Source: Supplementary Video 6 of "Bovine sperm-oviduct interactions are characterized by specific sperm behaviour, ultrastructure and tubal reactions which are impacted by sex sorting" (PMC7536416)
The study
The authors place frozen-thawed bull sperm, either conventional or sex-sorted by flow cytometry, on opened pieces of oviduct taken from cows after slaughter, and film how the sperm behave on the lining. They also examine binding, ciliary beating and ultrastructure.

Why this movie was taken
It is one of a set of example movies of sperm behaviour on the ciliated inner surface of the ampulla, a part of the oviduct. Tissue was from cows in diestrus, kept at 37 °C in HEPES buffer and incubated with about 1 million sperm for 15 min before imaging. Transmitted-light greyscale, no fluorescent marker, one panel, 40× water-immersion objective. The printed clock runs from 0 to 14.966 s. No scale bar is visible. Recordings were made at 0, 15, 30 and 45 min; which one this is is not stated. Unsure: the supplement says the sperm are sex-sorted, but a figure legend citing this movie says conventional.

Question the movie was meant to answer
How do sperm at the oviduct surface lie relative to the epithelium, and what, if anything, do their heads and tails do over time?

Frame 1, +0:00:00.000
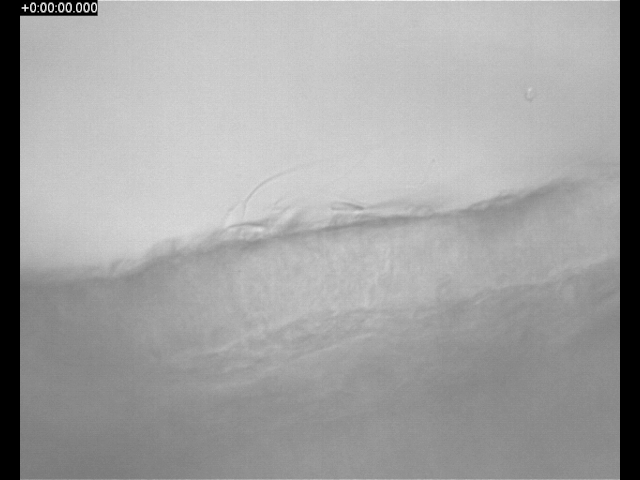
This is the lining of a cow's ampulla seen edge-on: a columnar epithelium of ciliated and secretory cells, with connective tissue beneath and fluid-filled lumen above. Ciliated cells normally move fluid and eggs, and they also hold sperm. In cattle, other work shows that seminal-plasma proteins on the sperm head (BSP proteins) interact with annexins on these cells [PMC12278443], and that oviduct fucose helps sperm bind [PMC8544518]. Binding prolongs sperm life, and release is linked to capacitation and hyperactivated beating [PMC9139440]. The tissue here comes from diestrus, when progesterone dominates. The experiment asks whether sperm reach and hold this surface, how they lie on it, and whether their tails keep beating.

At the start, at least two sperm appear to be at the apical border, in or just above the indistinct fringe where cilia should be. Both dark probable heads lie nearly parallel to the epithelium, seen as slim profiles, rather than pointing into it. Beside the nearer one a long flagellum arches into the lumen. Its base meets two faint edges enclosing a pale area above that head, so it may belong to a further sperm, seen face-on and slanting into the fringe. The epithelial sheet looks continuous here. A single frame cannot separate firm binding from brief contact or entanglement in cilia or mucus, nor a beating tail from a still one; heads that stay put while tails move would favour attachment.

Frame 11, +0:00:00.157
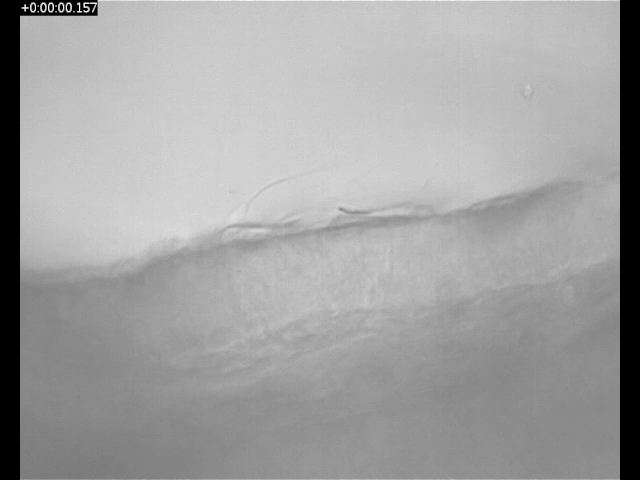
The sperm at the surface keep their places on the epithelium, but they behave differently. The sperm farther along the surface is being rocked: its head turns from a broad profile to a thin, slightly bent one as the blunt end lifts a little, moving by only a fraction of its length. Bull sperm heads are flat paddles, so this fits rolling about the long axis. A faint line trailing from the head, probably its flagellum, changes angle. Tail beating is therefore the likely driver, though cilia could also push the head. A head that rocks without leaving suggests a flexible tether, but 0.16 s is too short to prove binding.

The nearer dark head stays nearly parallel to the cell surface, with only small tilts. The long flagellum beside it keeps its arched form, but its height rises and then falls by about a third of a head length within 0.06 s, so it is moving rather than stiff. Between the heads, fine apical streaks change shape from moment to moment, probably cilia beating, so the ciliated cells appear active in this excised tissue.

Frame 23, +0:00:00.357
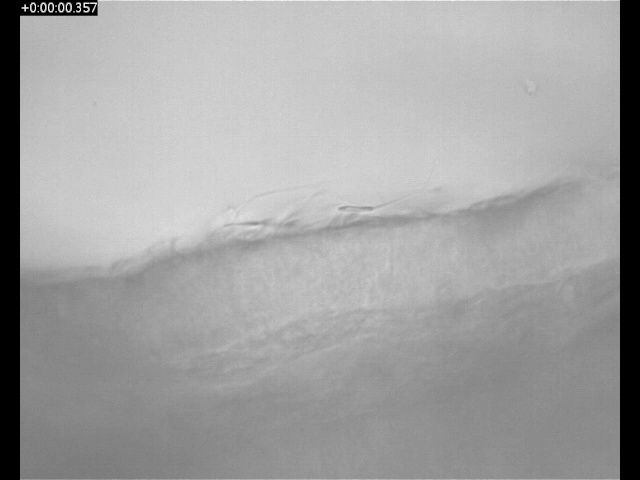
The sperm farther along the surface appears to be held by its head while its tail swings. Over most of this interval its head stays tilted, then by 0.357 s it levels into a slim outlined profile as the faint flagellum behind it swings up from the epithelium into the lumen. The free front end hardly shifts while the tail end rises, so the head pivots as if tethered near its front. Other work places binding on the rostral head, over the acrosome, but the contact itself is not resolved here, and cilia or mucus could also hold it.

The nearer head again keeps its place, almost parallel to the cells. The arched flagellum beside it sinks a little until about 0.33 s, then flattens within roughly 30 ms. A bend that opens this quickly is probably dynein-driven beating, though ciliary flow could contribute. Neither sperm advances, so this motion is not producing progress along the lining.

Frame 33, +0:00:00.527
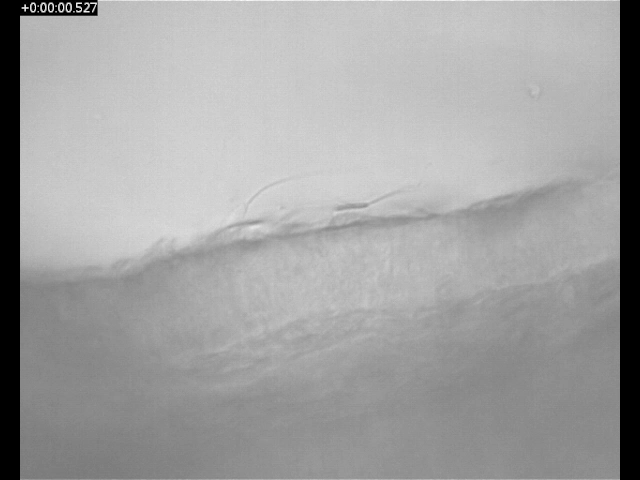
The arched flagellum is beating around an anchored base, so this is probably a live tail on a sperm that stays put. From its flattened state it rears into a steep arch by about 0.40 s, flattens again near 0.50 s and is arched by 0.527 s. That suggests roughly 7 beats per second, though sparse sampling could hide faster cycles. A repeating bend that starts close to the base fits dynein-driven beating better than passive drift, but cilia can beat at similar rates.

The nearer probable head is less still than it looks at first: it bows or tilts slightly when the tail is arched and thins when it flattens. Over so few frames this match could be chance, or cilia could be shaking both. The flagellum's base instead meets a pale outlined area above that head, perhaps another head seen face-on.

The farther head stays in place, turning from an outlined to a darker, slightly tilted profile, probably a small roll. Its flagellum now visibly joins its rear end and points into the lumen. Cilia-like streaks lie between this head and the cells, so it may be held at the cilia rather than the cell body.

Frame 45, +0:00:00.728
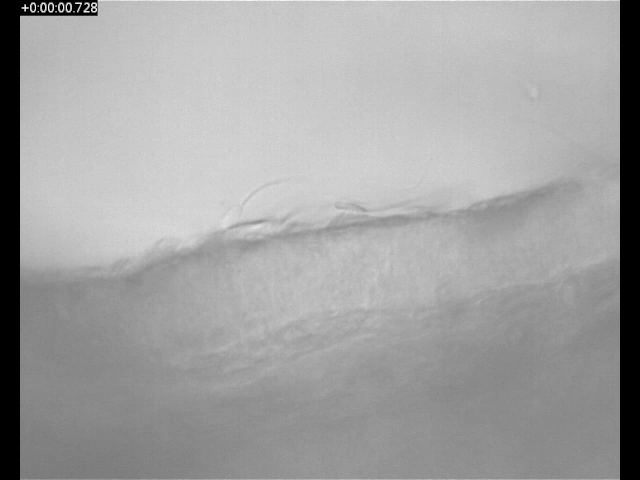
The farther sperm's head stays at one site on the epithelium while the head and tail swing together and the head rolls. When the flagellum points up into the lumen, at 0.527 s and again around 0.63 s, the head is a thin dark profile. By 0.70 s its rear end dips toward the cells and the head opens into a broader outlined paddle, still so at 0.728 s. A flat head seen first edge-on and then more face-on suggests rolling as well as pitching. The likely cause is flagellar torque acting against a flexible hold, although beating cilia beneath could add to it or drive it.

The nearer dark head stays slim and almost parallel to the cells. The flagellum above it stays arched but is beating: it rears around 0.63–0.66 s and drops by over a third of a head length by 0.70 s. Its base joins a pale, paddle-shaped outline that slants down into the ciliary fringe, so it probably belongs to a separate sperm seen face-on, with its head angled into the cilia. The cilia-like streaks between the heads keep changing shape, and no sperm advances or detaches.

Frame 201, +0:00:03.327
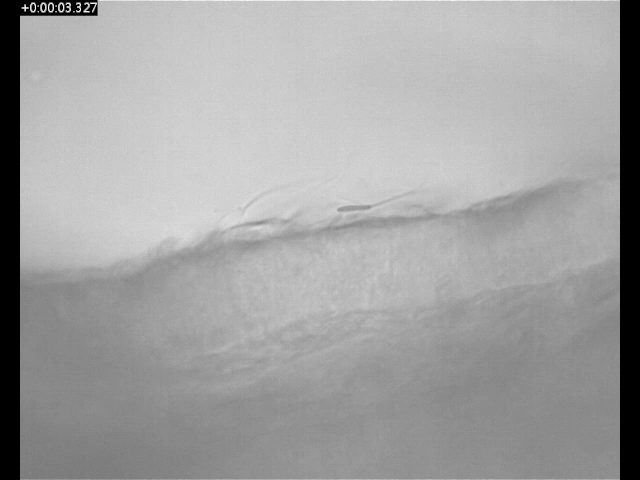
The surface sperm remain held at the same sites on the epithelium 2.6 s later, with their tails still moving, so the hold outlasts many strokes and brief contact becomes a less likely explanation. The farther head swings and rolls in place. Its rear tips toward the lumen with the flagellum raised (about 2.86 s), it turns to a pale, broad face near 2.96 s, drops its rear toward the cells by 3.13–3.23 s, then levels edge-on with the tail raised again. Its front keeps its height above the cells but slides back and forth along the surface by up to half a head length, so the tether is compliant rather than a fixed pivot. Whatever drives the swing turns the head without moving the sperm along.

Between about 0.7 and 2 s the arched flagellum settles lower by nearly half a head length, then keeps moving about this lower posture. The nearer dark head also remains, tilting slightly, but its tilts do not keep step with the arch, so they are more likely ciliary shaking than the work of that tail. The flagellum's base stays on the pale outline, favouring a second sperm among the cilia. Cilia-like streaks still change shape between them. Receptor binding and mechanical trapping still cannot be separated.

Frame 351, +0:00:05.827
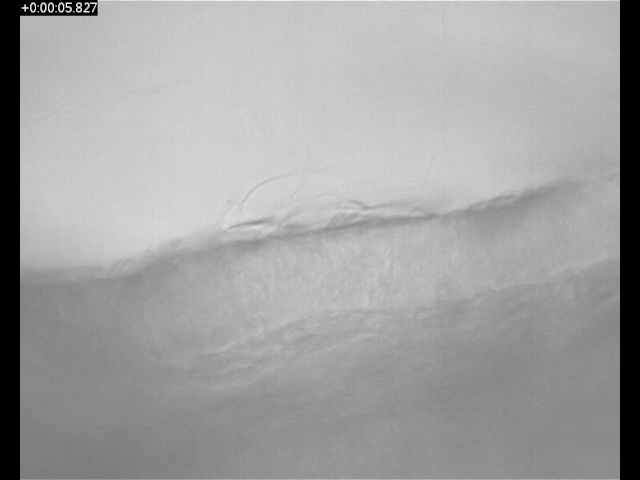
The surface sperm are still held at the same sites after nearly 6 s, with their flagella still moving, so the attachment withstands sustained pulling. The farther head shows its pale, broad face near 5.10–5.20 s, turns edge-on with its rear toward the cells, tips its rear into the lumen by 5.57 s, and is broad again at 5.827 s. That gives one rocking or rolling cycle about every 0.7 s. Cilia-like strands span the gap between its front and the epithelium, making ciliary tethering plausible, but no contact is resolved. The nearer head stays almost parallel to the cells. From about 4.7 s the flagellum above it rears into a higher arch while still oscillating, so that tail changes its posture as well as beating.

Another sperm passes through the lumen, away from the epithelium. It shifts by most of a head length over half a second, turns from broad to slim, and fades, probably leaving focus. It moves sideways toward the epithelium, with almost no advance along its own axis, and a particle nearby travels at a similar speed. This fits drifting or sinking in the fluid better than swimming. Its displacement contrasts with the fixed positions of the surface sperm and argues that those are restrained locally.

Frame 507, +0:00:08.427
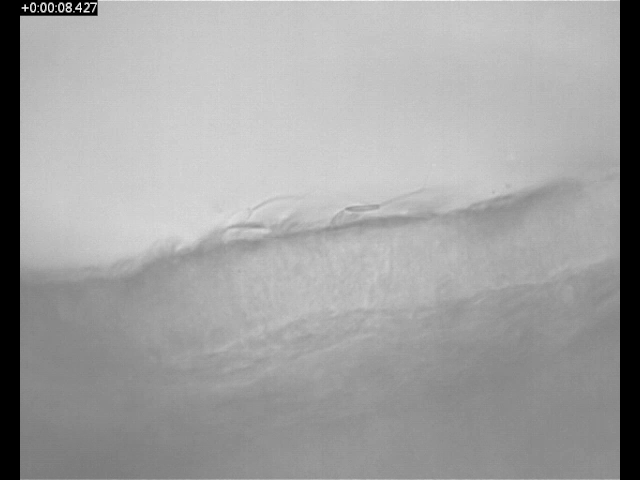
The surface sperm remain held at the same epithelial sites after more than 8 s, with no sign that continued movement is loosening them. The farther sperm repeats its earlier sequence: its head is edge-on with the flagellum raised (7.70–7.80 s), becomes pale and broad near 8.07 s, drops its rear toward the cells by 8.17–8.33 s, then levels with the tail raised again at 8.427 s. This supports a rocking or rolling cycle of roughly 0.7 s. The tail's first part swings together with the head, as one stiff lever, so the drive could come from the distal tail or from the cilia beneath.

A strand spans from near this head's front to the epithelium and persists through these postures, leaning to and fro with the head. It follows the head's slow rhythm and lacks the faster flicker of neighbouring cilia. Loaded cilia could behave this way, though a mucus strand would too, and adhesion molecules cannot be seen.

The nearer dark head stays parallel to the surface. The arched flagellum sinks back to its lower posture between about 6.5 and 7.2 s and keeps oscillating. A faint line running from its base toward this head's front probably forms one edge of the pale paddle-shaped outline, favouring a separate sperm slanting into the cilia.

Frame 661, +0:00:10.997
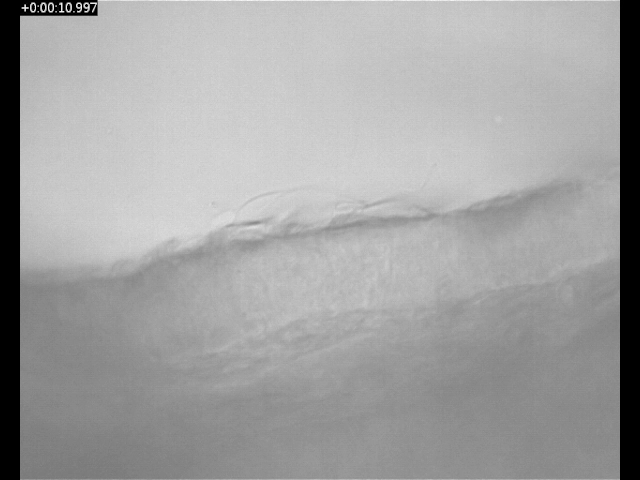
The surface sperm are still held at the same epithelial sites at 11 s, and the farther one repeats its earlier movement. Its head shows its pale, broad face at 10.27 s, turns edge-on, drops its rear toward the cells by 10.47–10.54 s, levels, tips its rear into the lumen from about 10.74 s, and is broad again at 10.997 s. The same order and roughly 0.7 s period across several seconds suggest a regular drive, probably flagellar, against an elastic hold, with no sign of weakening. As the rear drops, the front slides tailward by about 0.4 of a head length and the strand beneath it leans the same way, so the hold gives and recovers in each cycle.

The nearer head stays nearly parallel to the cells while the arched flagellum above it oscillates and briefly rears at about 10.3–10.6 s. That tail remains active, probably on the pale, slanting head beside it.

Small particles in the lumen appear to drift slowly in the direction the tails point, at under two head lengths per second. Ciliary flow probably contributes, and the sperm seen earlier in the lumen was probably carried too. The held heads therefore resist both flow and their own movement.

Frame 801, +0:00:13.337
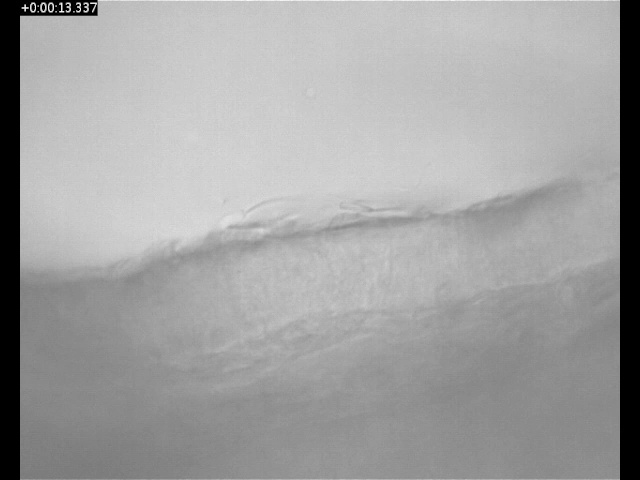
The farther sperm is still tethered at 13.3 s and keeps the same cycle, but the rear of its head swings roughly a quarter less between about 11.6 and 13 s. Its head is broad at 12.60 s, edge-on with the rear toward the cells by 12.70 s, level with the flagellum raised into the lumen from 12.97 s, and broad again by 13.24 s. The front stays hooked over the same strand, so the hold appears elastic rather than gradually yielding. A weaker swing at an unchanged rhythm could mean less drive, or a shift in the plane of motion. This cycle probably reports rocking or rolling of the whole cell; individual tail beats could be faster than this sampling resolves.

The nearer head also remains, almost parallel to the epithelium, while the arched flagellum keeps changing height in a fairly regular rhythm. Head tilt does not follow arch height here, arguing against their belonging to one cell. The arch starts from a pale, paddle-shaped body above that head's front end, probably a second sperm head seen face-on and slanting into the cilia.

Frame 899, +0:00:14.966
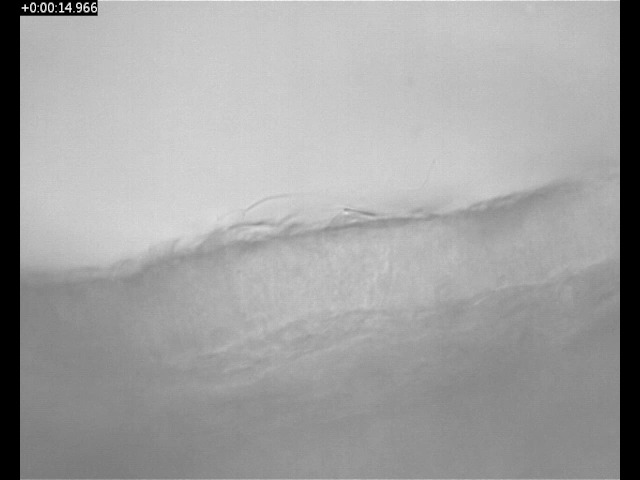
The farther sperm ends the recording still tethered, repeating its cycle with the swing of its tail back near its earlier size. Its head begins edge-on with its rear toward the cells (14.237 s), levels, tips its rear and flagellum into the lumen (14.507 s), shows its broad face (14.707–14.807 s), and is edge-on with rear down again by 14.966 s. A faint line rising into the lumen beyond the head is probably its distal flagellum, implying a strong bend along the tail. A flat head turning fully should show a broad face twice in each cycle; only one is seen, so back-and-forth rocking or a half-turn fits better than a full roll.

The nearer dark head stays almost parallel to the epithelium beneath the moving arch, which probably belongs to the pale, slanting head beside it. Over 15 s, two heads therefore lie along the surface, a probable third angles into the cilia, and all stay held while at least two flagella move in the lumen. This supports sustained attachment, probably at the cilia, without identifying its molecules or excluding entanglement.

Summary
The ampulla's epithelium holds at least two sperm, probably three, at its apical fringe for the whole 15 s, without any advancing or detaching. The farther sperm repeats one cycle about 20 times, once per 0.74 s. Its head is edge-on with the tail raised into the lumen (0.527, 3.327 s), shows its broad face (10.997 s), then drops its rear toward the cells (14.966 s). The head's front slides along the surface by up to half a head length while a strand, probably cilia, leans with it, so the hold behaves like a compliant tether. The swing weakens by about a quarter near 11.6–13 s and then largely recovers.

The first part of the tail swings with the head as one stiff lever, with no visible delay, so the distal tail or the cilia could drive the cycle. The nearer dark head stays flat and trembles at about 9–11 Hz, like neighbouring cilia (about 5–10 Hz). The arched flagellum above it has another rhythm, apparently 7–8 Hz but possibly near 23 Hz at this sampling. Its base joins a pale, paddle-shaped outline, probably a third head slanting into the cilia. In other work, sperm-head proteins interact with oviduct cells [PMC12278443]; these frames cannot show that chemistry.

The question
The movie answers this partly. Two heads lie along the epithelium, roughly parallel to it, and a probable third angles in; the visible flagella project into the lumen (0.000, 0.527, 3.327 s). The farther head stays at one site but pitches and changes face while its joined tail swings (0.527, 3.327, 10.997, 14.966 s). The nearer dark head moves little and shows no tail that is clearly its own. Fixed heads with moving tails support sustained attachment, but receptor binding, ciliary entanglement and mucus remain possible. In healthy oviducts sperm were reported bound to cilia at a tangential angle, whereas in inflamed ones most lay flat, stuck in mucus [PMC6659645], so a flat posture is not by itself evidence of normal binding. The supplement lists this film as immotile sperm; flagella here clearly move, though none yields progress. A few sperm of uncertain sorting status, with no matched comparison, cannot show what is typical or whether sorting matters.

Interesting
1. The farther sperm cycles at about 1.4 Hz, whereas free bovine sperm beat near 24 Hz and roll near 6 Hz, and sperm rolling together with a tight cap slow to about 1.3 Hz [PMC8113191]. A head loaded by its tether could therefore rock this slowly. But in a companion film a flat sperm labelled immotile also rocks slowly, less regularly, so cilia are a real alternative. I am confident of the period, not the cause. High-speed imaging before and after stopping the sperm's motor, with cilia left beating, would test this.

2. The strand under the farther head follows the 1.4 Hz cycle and lacks the 9–10 Hz flicker of cilia beside it. Cilia gripping a head may be pulled out of their own beat, or the strand may be mucus. I am moderately sure of the contrast, less of the strand's identity. Labelling cilia, mucus and acrosomes, then adding fucose-containing competitors, would separate binding from trapping.

3. At the nearer site a flat, trembling head and a probable slanting head with an active tail sit side by side. The flat one may be passive cargo of the cilia and the slanting one a vital bound sperm. This is a guess from two cells. Three-dimensional imaging with a viability dye, followed by electron microscopy of the same sperm, could test it.

